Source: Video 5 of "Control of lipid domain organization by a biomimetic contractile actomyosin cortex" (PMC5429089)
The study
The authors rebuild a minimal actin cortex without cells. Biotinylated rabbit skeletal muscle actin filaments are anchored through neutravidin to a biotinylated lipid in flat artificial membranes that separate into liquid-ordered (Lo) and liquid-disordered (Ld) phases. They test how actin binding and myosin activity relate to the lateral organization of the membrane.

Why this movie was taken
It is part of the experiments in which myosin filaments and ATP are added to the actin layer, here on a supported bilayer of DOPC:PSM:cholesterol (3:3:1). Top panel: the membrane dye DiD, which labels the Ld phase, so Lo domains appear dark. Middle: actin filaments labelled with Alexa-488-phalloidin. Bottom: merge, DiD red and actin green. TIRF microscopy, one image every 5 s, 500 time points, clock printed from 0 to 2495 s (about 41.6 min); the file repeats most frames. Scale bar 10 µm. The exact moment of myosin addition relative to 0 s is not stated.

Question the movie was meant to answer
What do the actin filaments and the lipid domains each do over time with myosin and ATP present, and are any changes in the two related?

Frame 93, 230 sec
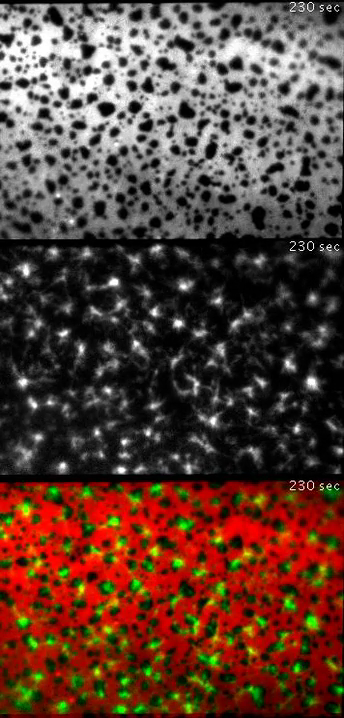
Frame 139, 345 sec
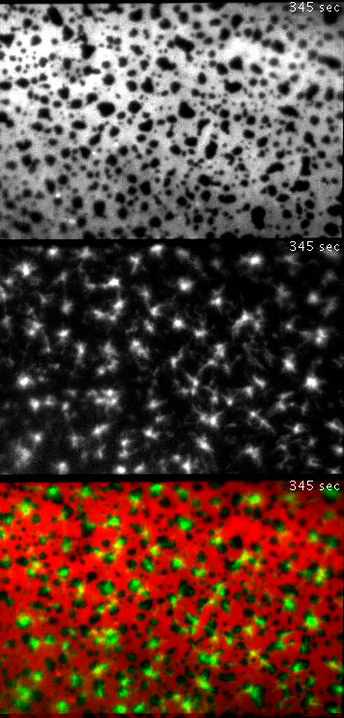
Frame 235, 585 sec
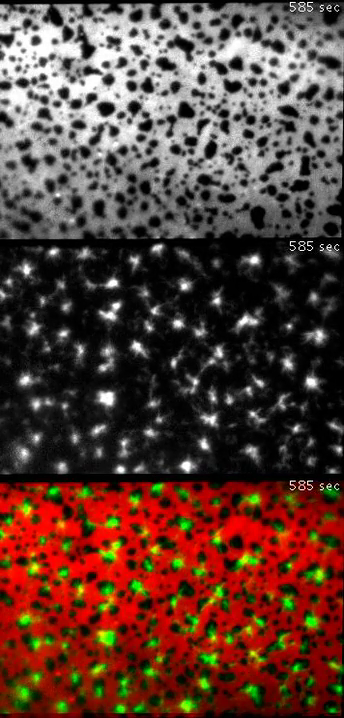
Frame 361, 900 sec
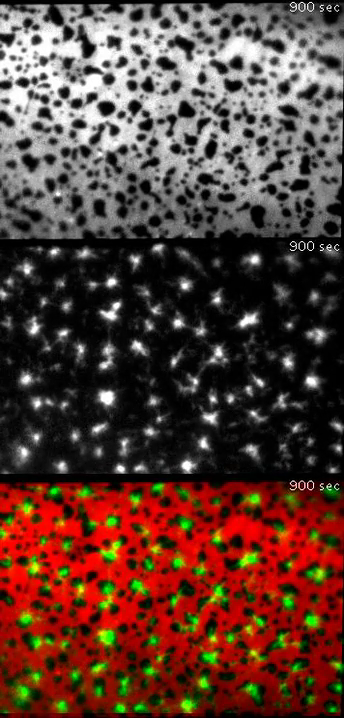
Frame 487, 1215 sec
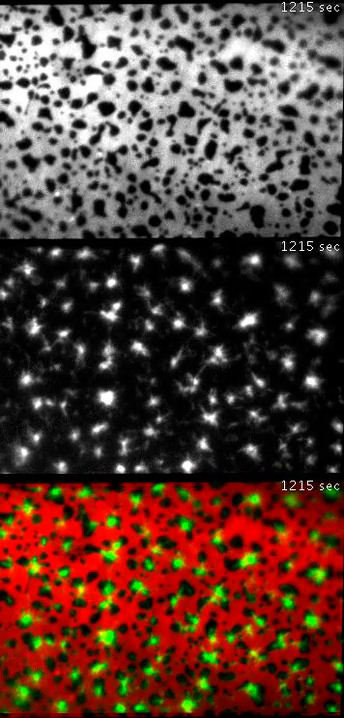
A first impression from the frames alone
Lo phase keeps growing under actin clusters after the clusters have stopped moving. Frames and note measurements: the mesh collapses by about 190 s and is nearly arrested after 900 s. Lo coverage under clusters still climbs from about 60% to 78%, while far from actin it stays near 28%. Known: drag on a supported bilayer slows the movement of whole domains, and an Lo-preferring tether can favour Lo locally. Inference: contraction may write a pattern of concentrated tethers that lipids then fill slowly by diffusion and growth at domain edges. Motor work would then affect the membrane through a lasting pattern rather than by dragging domains.

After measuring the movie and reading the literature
Membrane domains keep creeping under nearly stalled actin clumps
In one movie, after motor proteins pull an actin sheet into clumps and the clumps almost stop moving, ordered patches of the membrane expand slightly further beneath 53 of 64 clumps over the next 25 minutes, while similar patches without actin mostly keep their size; why they do so is untested.

The tests that would settle the cause cannot be run on these files: stopping the motors after collapse, leaving myosin out, or imaging the tethers. What follows is a confirmed observation with an inferred cause.

In this artificial cortex, actin is tied to a lipid that prefers the ordered (Lo) phase. Myosin gathers the mesh into clusters within a few minutes. The brightest actin becomes less confined to Lo (72% to about 52% by 125 s), though the share of all actin signal on Lo does not fall, so I do not claim that actin is stripped off Lo.

The reported growth is there. With cluster positions fixed, Lo coverage beneath them rises from 0.47 at 230 s to 0.56 at 900 s and 0.66 at 2425 s, while membrane beyond 2.6 µm stays near 20-22%; shifted masks give a fifth of the later change. It appears in 53 of 64 clusters and in four of four quadrants, one weakly. It survives other thresholds, blurring and raw intensity. The reader's percentages depend on the mask.

The clusters are nearly, not fully, arrested: their pattern changes by 0.4% per 150 s at 900 s and they move about 0.25 µm in the next 25 min. Lo coverage follows a time constant near 1140 s, against about 120 s for the main collapse. About half the gain precedes 900 s.

Lo grows from edges it already has. Near an edge, conversion is more than twice as likely under bright actin; far from an edge almost nothing converts. Domains of 80-140 px grow with a cluster (n=12) and not without (n=17); other size bins are thinner, and the largest bare domains also gain slightly. The advance is one or two pixels, near the optical limit, and most pixels that turn Lo lie outside the brightest actin.

This looks like wetting of a tether-rich patch by an existing domain. Gain does not follow residual motion, which argues against dragging, but nor does it follow cluster brightness significantly, and static myosin tension remains open.

Repeats are thin. Lo gain under clusters appears in 2 of 5 movies opened, but a post-arrest part only in Video 1, and small. Videos 6 and 7 are apparently crops of this film; the monolayer did not reverse.

The paper shows the end state (Fig 3G), total area and domain number, not this local time course. Honigmann 2014 already showed Lo following static actin held by an Lo-preferring pin. What is left as new is the slow, edge-led time course after a motor-made rearrangement. Köster 2016 could not be opened.

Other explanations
1. Static or residual myosin tension draws Lo edges in (about 25%). For: actin contrast still creeps; the paper shows stretching and fusion (Fig 3F). Against: gain is unrelated to displacement, and bare domains do not lose matching area. Arrest does not mean zero force, so it stays open.

2. Plain coarsening at large domains (about 7%). For: faint specks fall from 130 to 56, mostly far from clusters; the largest bare domains gain slightly. Against: bare 80-140 px domains do not grow. It may supply material.

3. Light-driven oxidation near Alexa-488 actin, or slow cooling (about 8%). For: total Lo area drifts from 0.26 to 0.30; peroxidation promotes phase separation (abstract of PMC10797634). Against: growth is local to actin. No dark control.

4. Imaging artefact: bleed-through, dye exclusion, blur, mask selection (about 5%). For: the advance is near the optical limit, and DiD in Ld far from Lo is 2-5% dimmer under actin. Against: that dimming is not progressive; Lo darkness is the same with or without actin; bleed-through would brighten red, the wrong sign; masks set beforehand and shifted controls keep the effect; channels were interleaved.

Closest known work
Nearest opened: PMC3957580 (Honigmann 2014; passages read). Same: actin bound through DSPE-PEG-biotin, an Lo-preferring lipid, gives Lo along filaments (PCC -0.37); an Ld-preferring pin gives Ld. Differs: static network, no myosin. Left as new: the time course after a motor-made rearrangement, with growth at edges and not by nucleation.

PMC5429089 (source, opened): same data; reports deformation and fusion. Differs: no local time course, no post-arrest growth.

Köster et al. 2016 (cited by the source; the PMC id I tried was not in the collection; not opened): according to the source, Lo domains disappear with loss of total Lo area. It could hold closer results.

PMC12499385 (title and abstract opening only): branched actin stabilizes lipid microdomains in vesicles; a different system.

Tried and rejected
Per-frame masks alone (selection changes with time; replaced by fixed masks). Reader's percentages as mask-independent values. Nucleation of new Lo under clusters (not seen). Depletion of bare Lo domains as the source (they do not shrink). Residual motion or cluster brightness as predictor of gain (neither significant). My earlier wording that contraction strips actin off Lo: narrowed, because only the brightest actin loses overlap and the share of total signal on Lo does not fall. Videos 6 and 7 as replicates (match as crops). Defocused frames dropped from kinetic fits.

